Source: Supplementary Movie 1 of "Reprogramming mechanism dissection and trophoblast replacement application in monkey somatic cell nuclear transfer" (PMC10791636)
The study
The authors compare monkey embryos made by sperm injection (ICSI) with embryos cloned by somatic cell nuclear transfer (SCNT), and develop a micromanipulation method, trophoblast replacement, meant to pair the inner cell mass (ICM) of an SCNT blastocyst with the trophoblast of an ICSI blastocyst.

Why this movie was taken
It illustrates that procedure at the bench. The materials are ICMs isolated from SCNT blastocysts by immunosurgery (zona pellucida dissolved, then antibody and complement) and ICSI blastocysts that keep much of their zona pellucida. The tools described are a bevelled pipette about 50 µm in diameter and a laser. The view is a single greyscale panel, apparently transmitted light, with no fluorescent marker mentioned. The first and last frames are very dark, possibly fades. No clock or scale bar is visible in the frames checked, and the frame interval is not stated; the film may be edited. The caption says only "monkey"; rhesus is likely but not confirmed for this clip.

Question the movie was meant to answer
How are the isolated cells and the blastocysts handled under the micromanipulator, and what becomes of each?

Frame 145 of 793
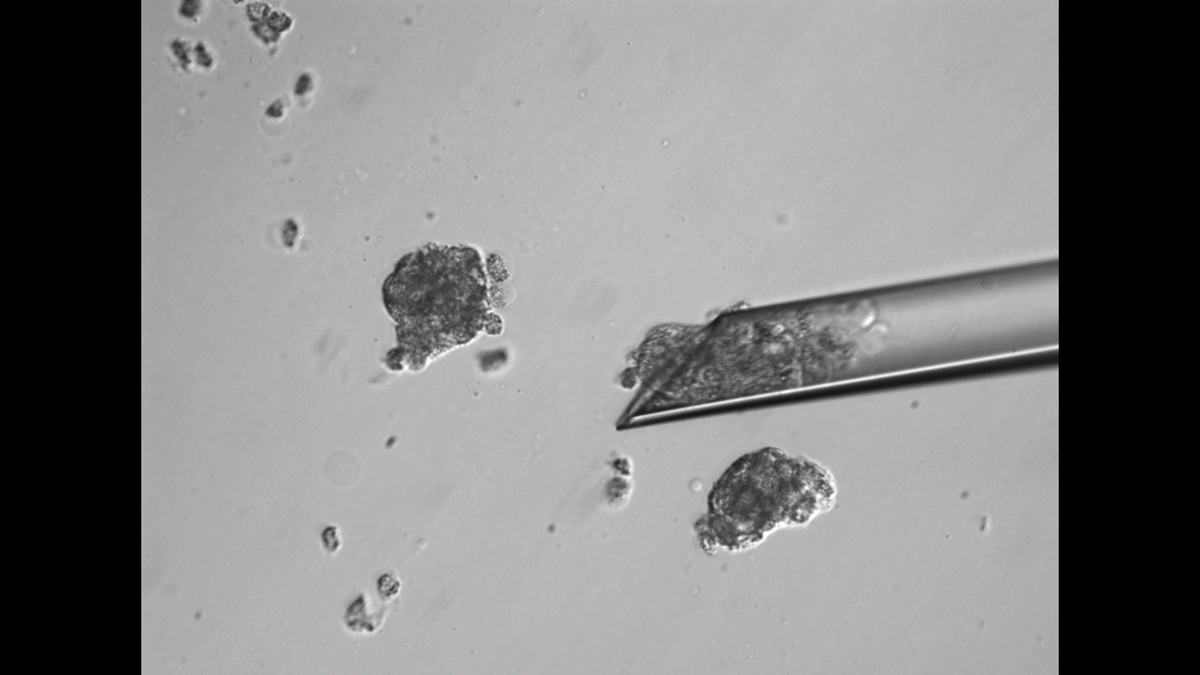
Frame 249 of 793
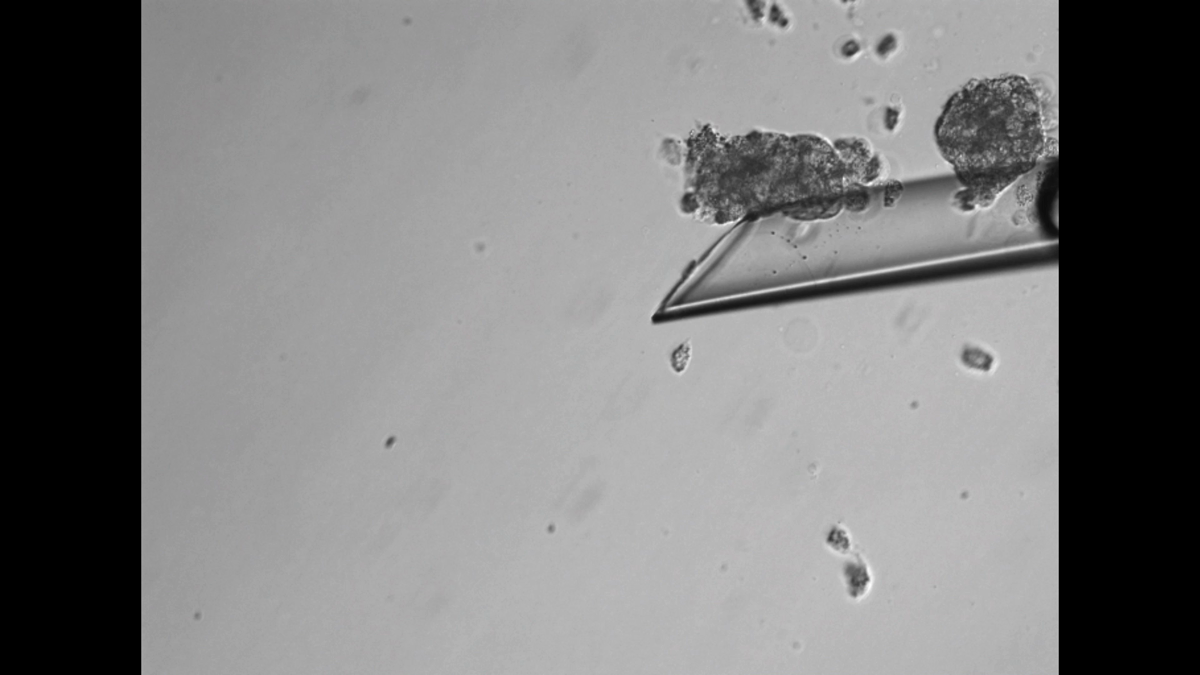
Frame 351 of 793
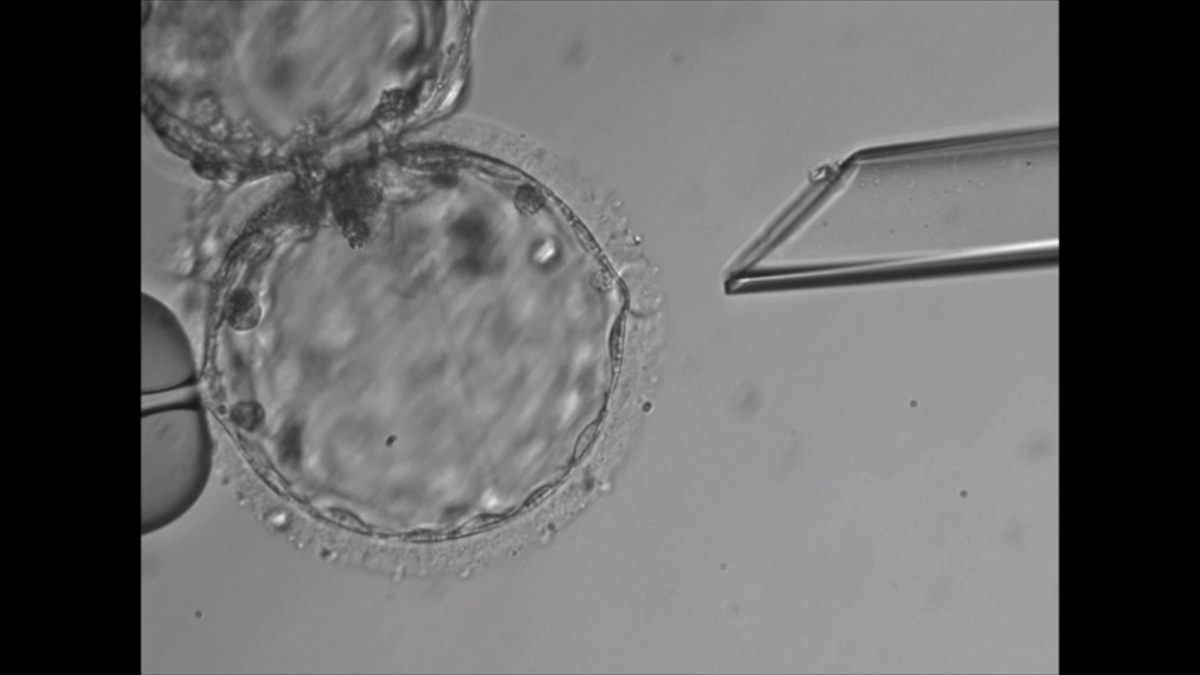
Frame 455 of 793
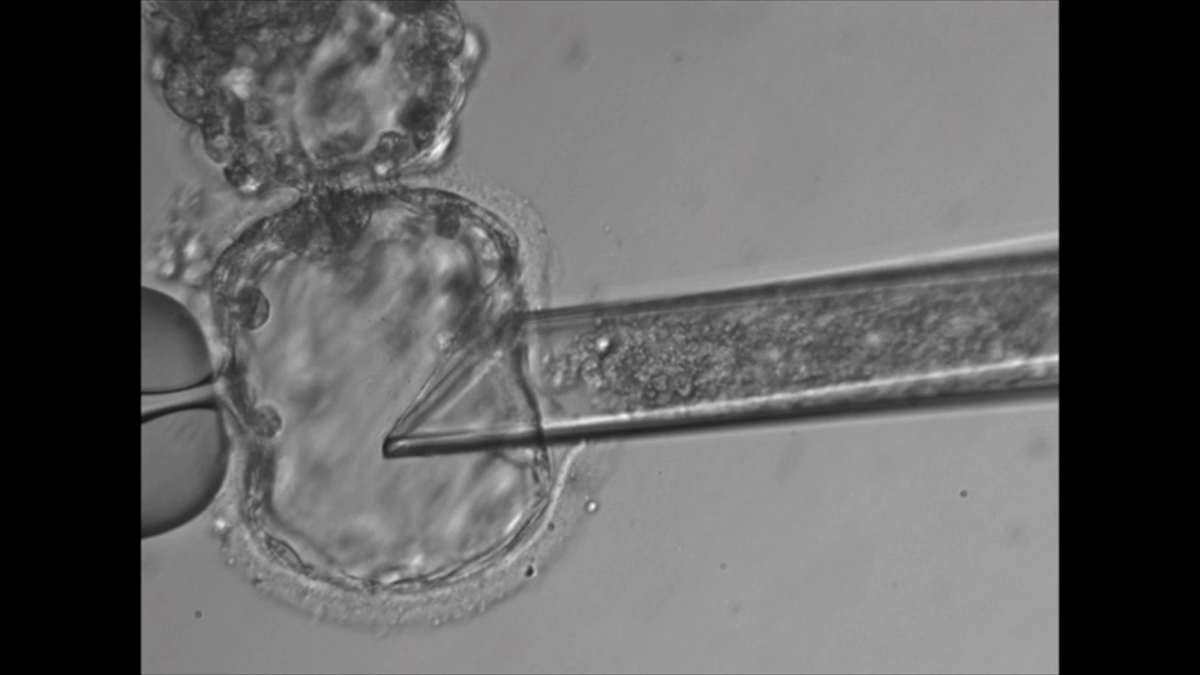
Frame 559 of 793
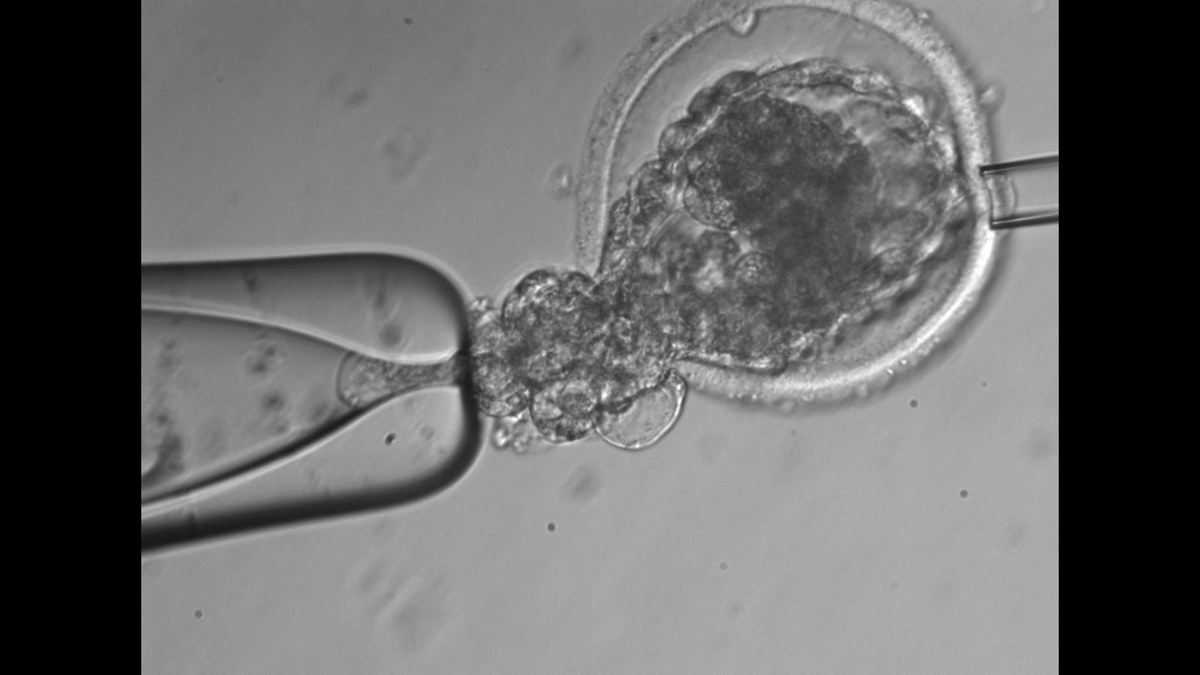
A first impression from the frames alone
The unsupported vesicle contracts at a distance while the punctured, zona-enclosed cavity stays full. Seen: the outer vesicle has a smooth outline at 318-351, becomes lumpier by 385 and is crumpled with a dense side at 430-453. The zona-enclosed sphere, where the wall was opened, keeps nearly the same size when not being indented. Known: blastocysts often shrink when their wall is breached, through fluid loss and actomyosin tension. Inference, option one: fluid drains through the neck and breach, and the zona or adhesion to it keeps the inner sphere from shrinking. Option two: the laser pulse triggers an active contraction that spreads through the epithelium. In option two the outer vesicle would drive fluid inward and help balloon the wall at 363, so cause and effect would be reversed. The coarse stills do not separate these.

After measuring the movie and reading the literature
Hatched bubble deflates while punctured embryo stays nearly full
In one filmed half-hatched monkey embryo, when a laser opened the shell-enclosed part, the part bulging outside the shell deflated strongly while the punctured part shrank only about 2% across, most simply because fluid moved between the two through their connecting neck.

Cause and mechanism are untested here: no flow tracer, no contractility inhibitor, no zona-free or sham-laser control, and only one breach in one embryo (1 of 1).

The object is a single ICSI blastocyst shaped like a figure eight. According to the Methods, a first slit lets the host inner cell mass hatch over about six hours; a second slit is then made to inject the cloned inner cell mass. The upper vesicle is therefore the hatched part of the same embryo, joined by a visible neck.

The deflation is real. After registration on the inner sphere, the outer vesicle is still in all six steps from frame 311 to 357, though a zona notch is present by 333-341. From 357 to 359, one sampled step, a bleb appears at the breach, the outer wall moves inward by 15 px on the left and 6 px on the right, and the tip of a dark neck clump moves 18 px into the inner cavity. Shrinkage continues in smaller steps to 395 and the outline becomes rough. The inner sphere does not stay perfectly full: a circle fit shows almost no change, but fixed rays show its lower and side walls moving in by 4-7 px at the same step, about 2% of its diameter, against about a fifth of the outer chord. The first reader's onset (385) is too late, and part of the 'dense side' is tissue newly in view.

Passive drainage fits best. Pressure falls when the inner wall opens, and the unsupported outer wall recoils and feeds fluid through the neck. When the needle later indents and injects, the clump is drawn back and a dark clump appears on the outer side. Against this, an earlier indentation did not move it, so the marker is imperfect. The zona need not be the reason: the smaller chamber would empty into the larger one anyway. A triggered active contraction is less likely but not excluded, because bleb and vesicle movement share one sampled step, and a hidden time cut is possible.

The paper says the blastocoel remained expanded during hatching, and Fig. 6 and Supplementary Fig. 11 show full spheres with outside tissue, but the deflation is not reported. The pattern is known: in mouse figure-eight blastocysts the outside part collapsed in 64 of 74 and the inside part in 0 of 74. What remains new is one puncture-linked example in monkey.

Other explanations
1) Laser-triggered active contraction spreading through the epithelium, as main driver: about 0.13. For: bleb and vesicle movement fall in the same sampled step, so the order cannot be resolved; movement continues to 395. Against: earlier zona notch gave no movement; no visible delay or wave; fastest first. Resting tension probably contributes to recoil under either reading (established knowledge, not measured).
2) Spontaneous outside collapse that happened to coincide: about 0.06. For: common in mouse (64 of 74). Against: coincidence with the breach in one step after 6 quiet steps.
3) Separate neighbouring embryo: about 0.02. Against: continuous neck, clump crossing it, Methods and Fig. 6a.
4) Movement, focus or edit artefact: about 0.04. Against: inner landmarks match at 0.97-0.98 across the step while the neck falls to 0.67. A hidden time cut at 357-359 cannot be excluded and would make the jump look faster than it was, which weakens the 'fastest first' argument.

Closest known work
PMC5383253 (opened), the nearest: mouse figure-eight blastocysts, outside collapse in 64 of 74, inside collapse in 0 of 74; authors suggest zona resistance and water flow from inside to outside. Same: the outside part collapses and the inside part does not; the ICM can be outside. Different: mouse, spontaneous, no puncture. Left as new: the collapse is tied to opening the inner part, in one monkey embryo, with a neck clump displaced inward.
PMC13025827 (opened): human double zona drilling with herniated ICM; all blastocysts collapsed after biopsy. Whole-embryo collapse differs from what is seen here; no chamber-by-chamber timing in the passages read.
PMC7360970 (opened): review of biopsy, collapse and double drilling.
PMC9216213 (listing only): laser shrinkage of blastocysts. PMC4682972, PMC5760060 (listings only): figure-eight hatching and ICM splitting or incarceration.

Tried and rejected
Full outer area: not measurable, vesicle cropped. Edges relative to fitted circle centres scattered about 6 px; replaced by landmark registration. Circle fit hid the small inner shrinkage seen with fixed-centre rays; my earlier 'under 1%' is replaced by about 2% in diameter. Texture-based clump tip did not advance (208 to 199 px) while the dark-pixel tip did (246 to 264 px): the texture mask did not follow the clump, as the pictures show. Left-edge traces often wrong at the border or debris. Registration fails after about 395 because of the pipette, so late refilling rests on crease-based chords and eye. Ordering bleb against vesicle: impossible. One script crash.

